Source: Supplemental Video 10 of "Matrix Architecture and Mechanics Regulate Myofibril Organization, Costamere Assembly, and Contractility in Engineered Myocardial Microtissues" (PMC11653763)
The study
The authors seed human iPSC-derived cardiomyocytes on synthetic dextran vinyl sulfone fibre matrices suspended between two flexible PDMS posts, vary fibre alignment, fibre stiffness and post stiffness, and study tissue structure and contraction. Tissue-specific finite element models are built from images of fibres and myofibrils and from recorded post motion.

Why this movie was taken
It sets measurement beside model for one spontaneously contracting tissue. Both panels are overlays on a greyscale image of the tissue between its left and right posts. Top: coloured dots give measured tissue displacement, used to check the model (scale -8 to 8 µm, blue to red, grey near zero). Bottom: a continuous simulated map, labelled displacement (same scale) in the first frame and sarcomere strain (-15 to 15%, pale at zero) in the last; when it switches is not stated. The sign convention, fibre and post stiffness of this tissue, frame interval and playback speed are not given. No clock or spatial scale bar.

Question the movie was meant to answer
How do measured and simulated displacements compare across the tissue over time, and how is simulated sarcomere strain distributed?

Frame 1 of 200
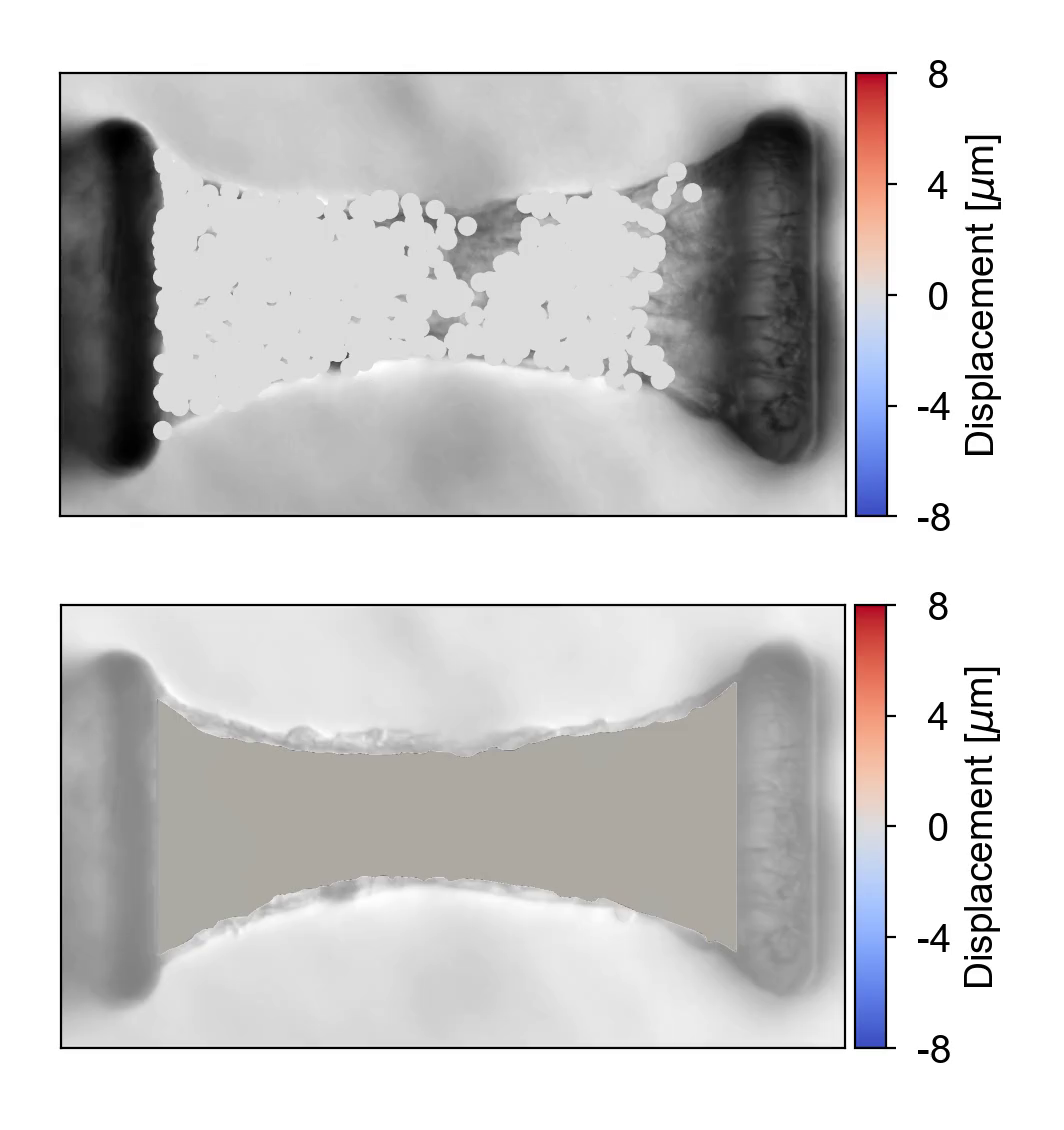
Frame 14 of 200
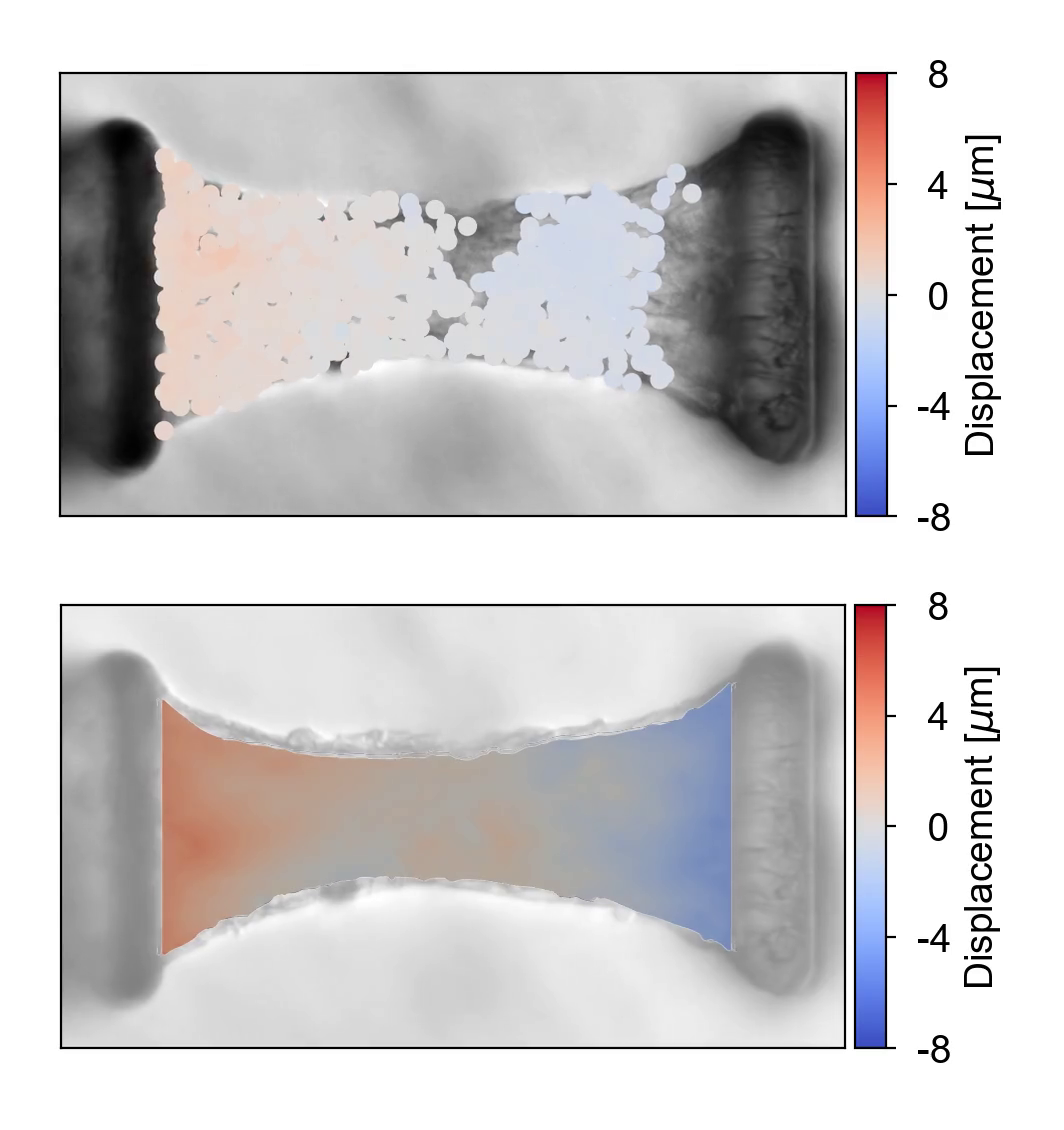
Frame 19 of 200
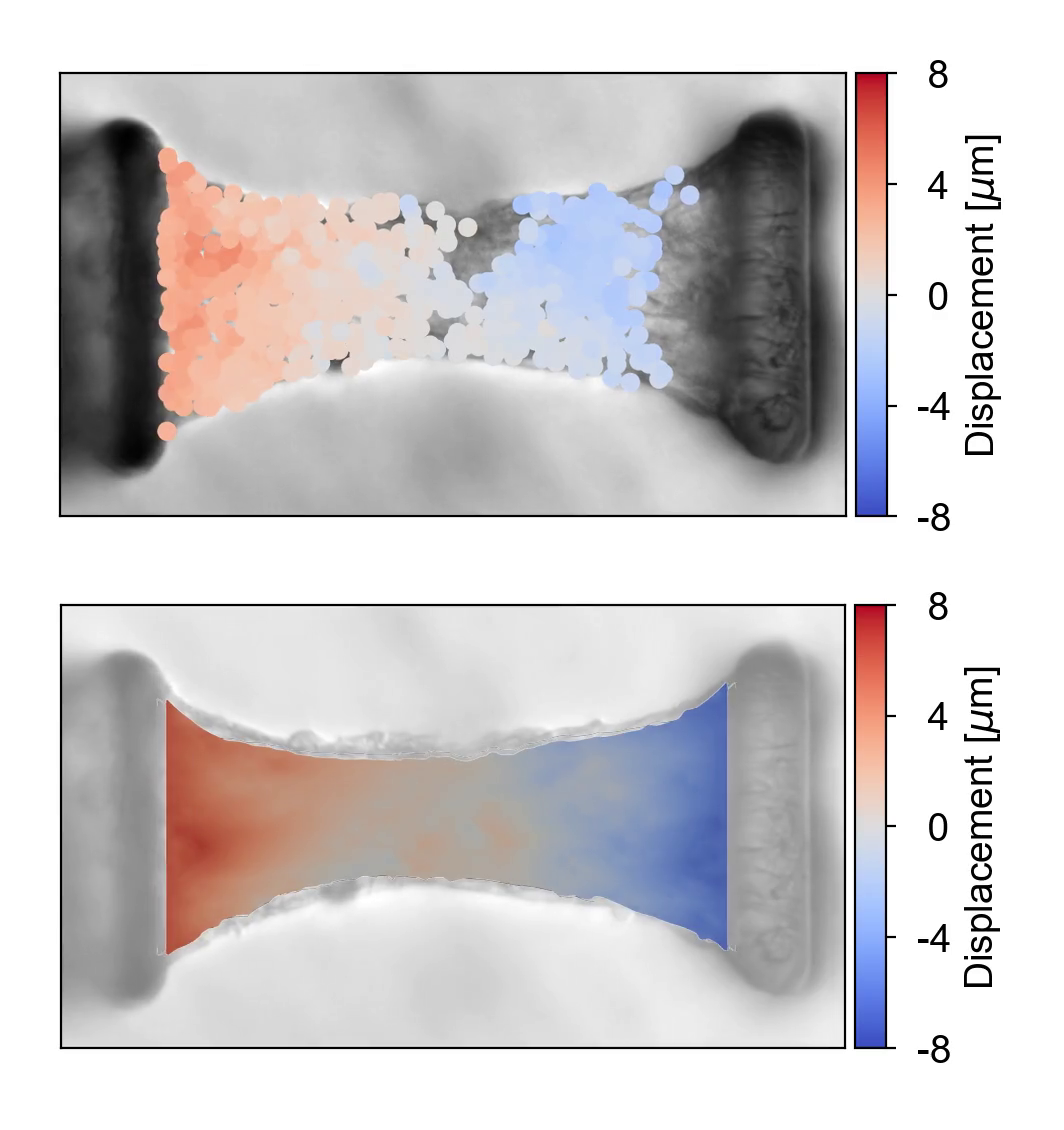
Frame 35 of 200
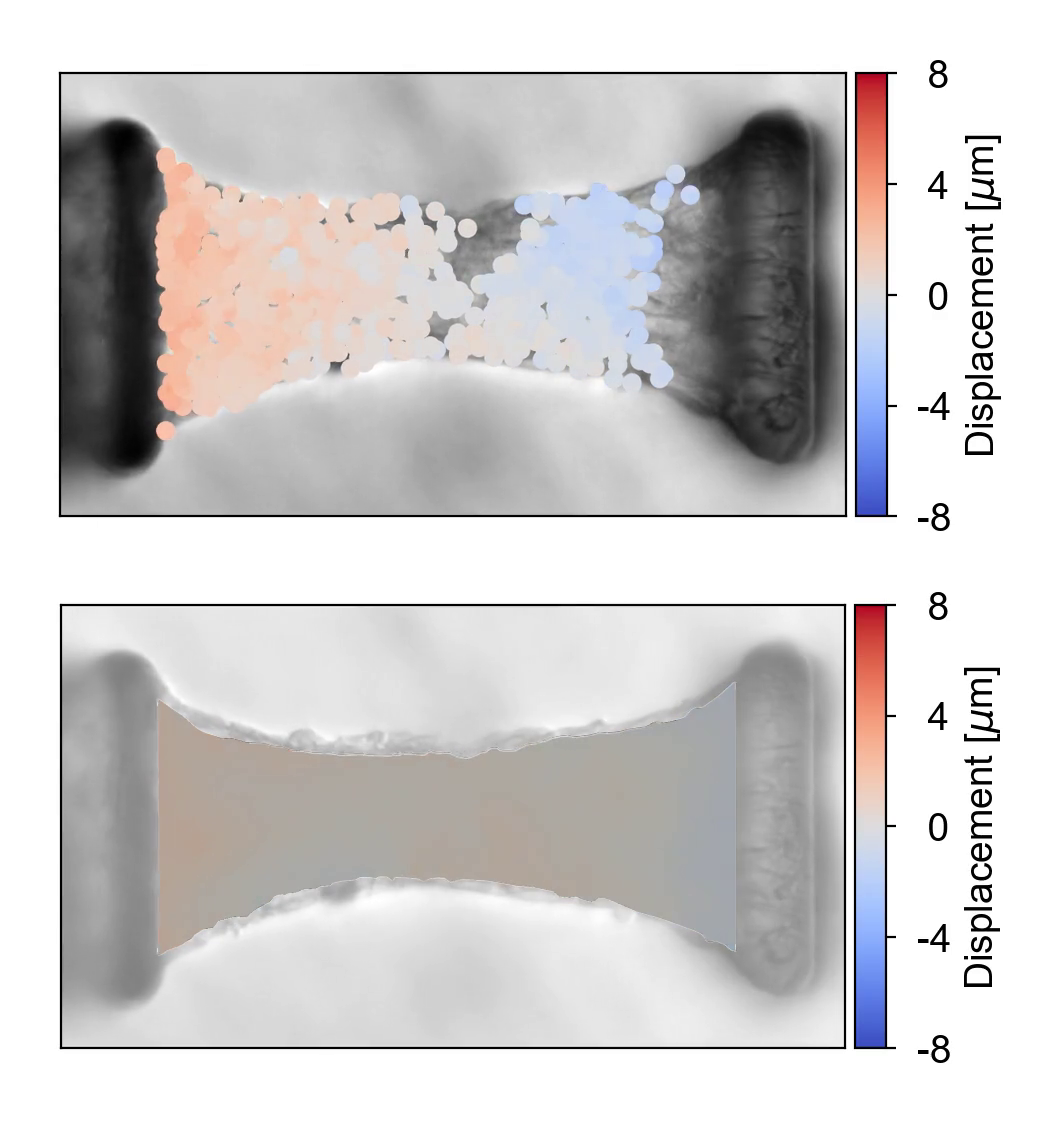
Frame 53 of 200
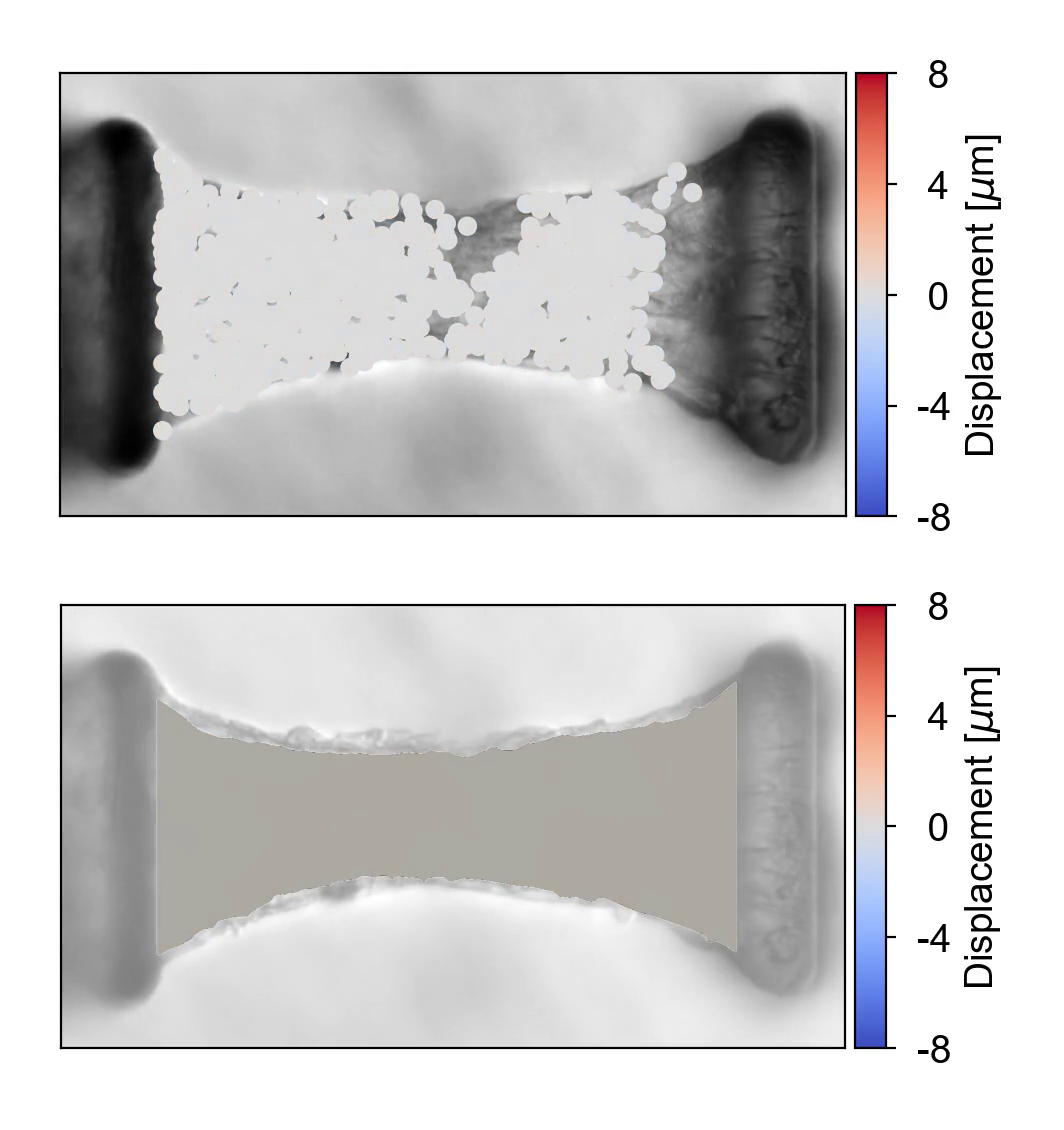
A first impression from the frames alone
The model's rightward-moving patch, which implies local stretch, has no measured counterpart. Seen: simulated displacement contains an isolated rightward-moving patch beyond mid-span in every displayed beat. The strain map later puts its largest stretched patches in about the same region. Tracked points cover much of the lower mid-span there and stay near zero with no matching patch. Inference: this is the one large stretched zone that the existing measurement can test, and it gives no support. The model may exaggerate compliance where imaged myofibrils are sparse, or the real cells may contract although few myofibrils were detected.

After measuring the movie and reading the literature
Model's local stretching: one hit, two misses
In one recorded beat of one engineered heart tissue, a computer model predicts three sizeable inner patches stretched lengthwise while the rest shortens; tracked motion shows stretch at one of the three (which could be chance, about 1 in 9) and ordinary shortening at the other two.

First, what could not be tested: the cause. There is no titin or fibre image of this tissue, the model cannot be rerun, and there is one tissue and one beat, replayed four times in the movie.

The question is whether muscle the model says is stretched during the beat really is stretched. Most of the tissue shortens as both posts are drawn in. The model also contains patches where shortening reverses: tissue on the right of the patch moves rightward more than tissue on its left.

The reader's observation holds. After converting colour to displacement, the model shows two rightward-moving patches in the lower mid-tissue, each with a stretched zone on its left. Across these the model predicts rises of 1.08 and 0.88 µm; the tracked tissue falls by 0.89 and 0.48 µm, much like its surroundings. The model leads the recording by about three frames, but the sign difference holds at five matched phases. No sampled same-span step in the central measured field reaches these predictions, and no tested shift or stretch of the model makes the central zones positive. The second zone is only 56% covered by dots; the first, 88% covered, carries the claim.

The wider reading needs correcting. This is not the one large stretched zone open to test. A third zone, at the upper right in well-tracked tissue, has a model step of +0.82 µm and a measured step of +0.79 µm. Averaged over the zone, measured stretch is only about 40% of that predicted, and a chance match has about an 11% probability over three zones. So 2 of 3 sizeable inner zones miss and 1 matches. Counting an edge zone and a tiny one, signs agree in 2 of 5. The measured field also has stretch steps the model lacks, so tracking noise or missing biology remains open.

The likeliest cause, inferred, is the model's input. Its stretched strain patches follow its reversed gradient, and Fig. 4b shows holes in a titin-derived density field. The model matches post motion by design, and Methods describe the myofibril characterization as probabilistic. A locally wrong hole could produce a false stretched patch while post motion still fits.

The source paper shows holes and patches but, in the parts read, plots agreement only at the posts. The companion model paper could not be opened and may hold the comparison. The nearest opened paper, PMC10965069, already reports measured extension in another tissue type. The message is modest: in this tissue, simulated stretched patches should not be taken as fact without local displacement checks. The decisive test is titin imaging and tracking of the same tissue, with the model rerun after filling each hole.

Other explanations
1. Tracking too coarse, noisy or gappy (20%). For: B has 56% coverage; optical-flow windows may smooth small patches; the measured field has bumps unmatched by the model, including a +1.5 µm step at x about 620, so spatial noise is not small. Against: predicted rises at A and B exceed every sampled same-span step, and C is recovered, if C is real.
2. Misregistration (10%). Over 324 shifts (to 40 px) and vertical stretches the measured gradient in the central zones is never positive (maximum -0.001 µm/px); a vertical flip does not help. Against dismissing it: agreement at identity is weak (gradient r 0.24) and improves to 0.32 at a 40/30 px shift, the edge of the range; mesh zones are drawn in the contracted position while dot positions were taken as fixed.
3. Timing offset (under 3%): signs persist frame-locked and at five phases.
4. Depth: focal-plane tracking against a 2D projection (about 5%, untested).
For C being chance: a random central site is within 11 px of a measured step of at least 0.75 µm 3.9% of the time, about 11% over three zones if independent.

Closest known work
Nearest opened: PMC10965069 MicroBundleCompute (passages). Same: brightfield tracking including fibroTUGs, tested on synthetic data with a passive inclusion and one example from the Jilberto model; Fig. 7 reports measured extension at the centre of a different tissue type, linked to necking. Left as new: a comparison of model-predicted stretched zones with tracking in a real fibroTUG, one tissue.
PMC11653763 (source, opened): same model and movie; no local test found.
PMC13492994 (opened, passages): fibroTUG displacement and strain heterogeneity; no patchwise finite element comparison in passages read.
Jilberto et al. 2023 (PMC10938557), the model paper: not in the open collection. It may contain this comparison, so absence from print is not claimed.

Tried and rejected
Vertical flip, shifts and vertical stretches: none gives measured stretch in the central zones. Frame-locked comparison: same signs.
Results against the reading: C matches; the left-edge zone (x 184) matches, though measured displacement falls off at the post edge in upper rows too, so it is not a clean test. The measured field has other stretch steps the model does not show as separate zones: +0.69 at (599,195), next to C; +1.5 at (620,224); a small one, +0.54, at (400,190). Zone-averaged stretch at C is only about 40% of predicted.
The tiny zone (x 264) disagrees but is too small to weigh. A step scan at frames 19, 23 and 31 returned nothing, probably a threshold failure, and is not used. Independent optical flow under the dots was impossible: no raw movie of this tissue was recognised.

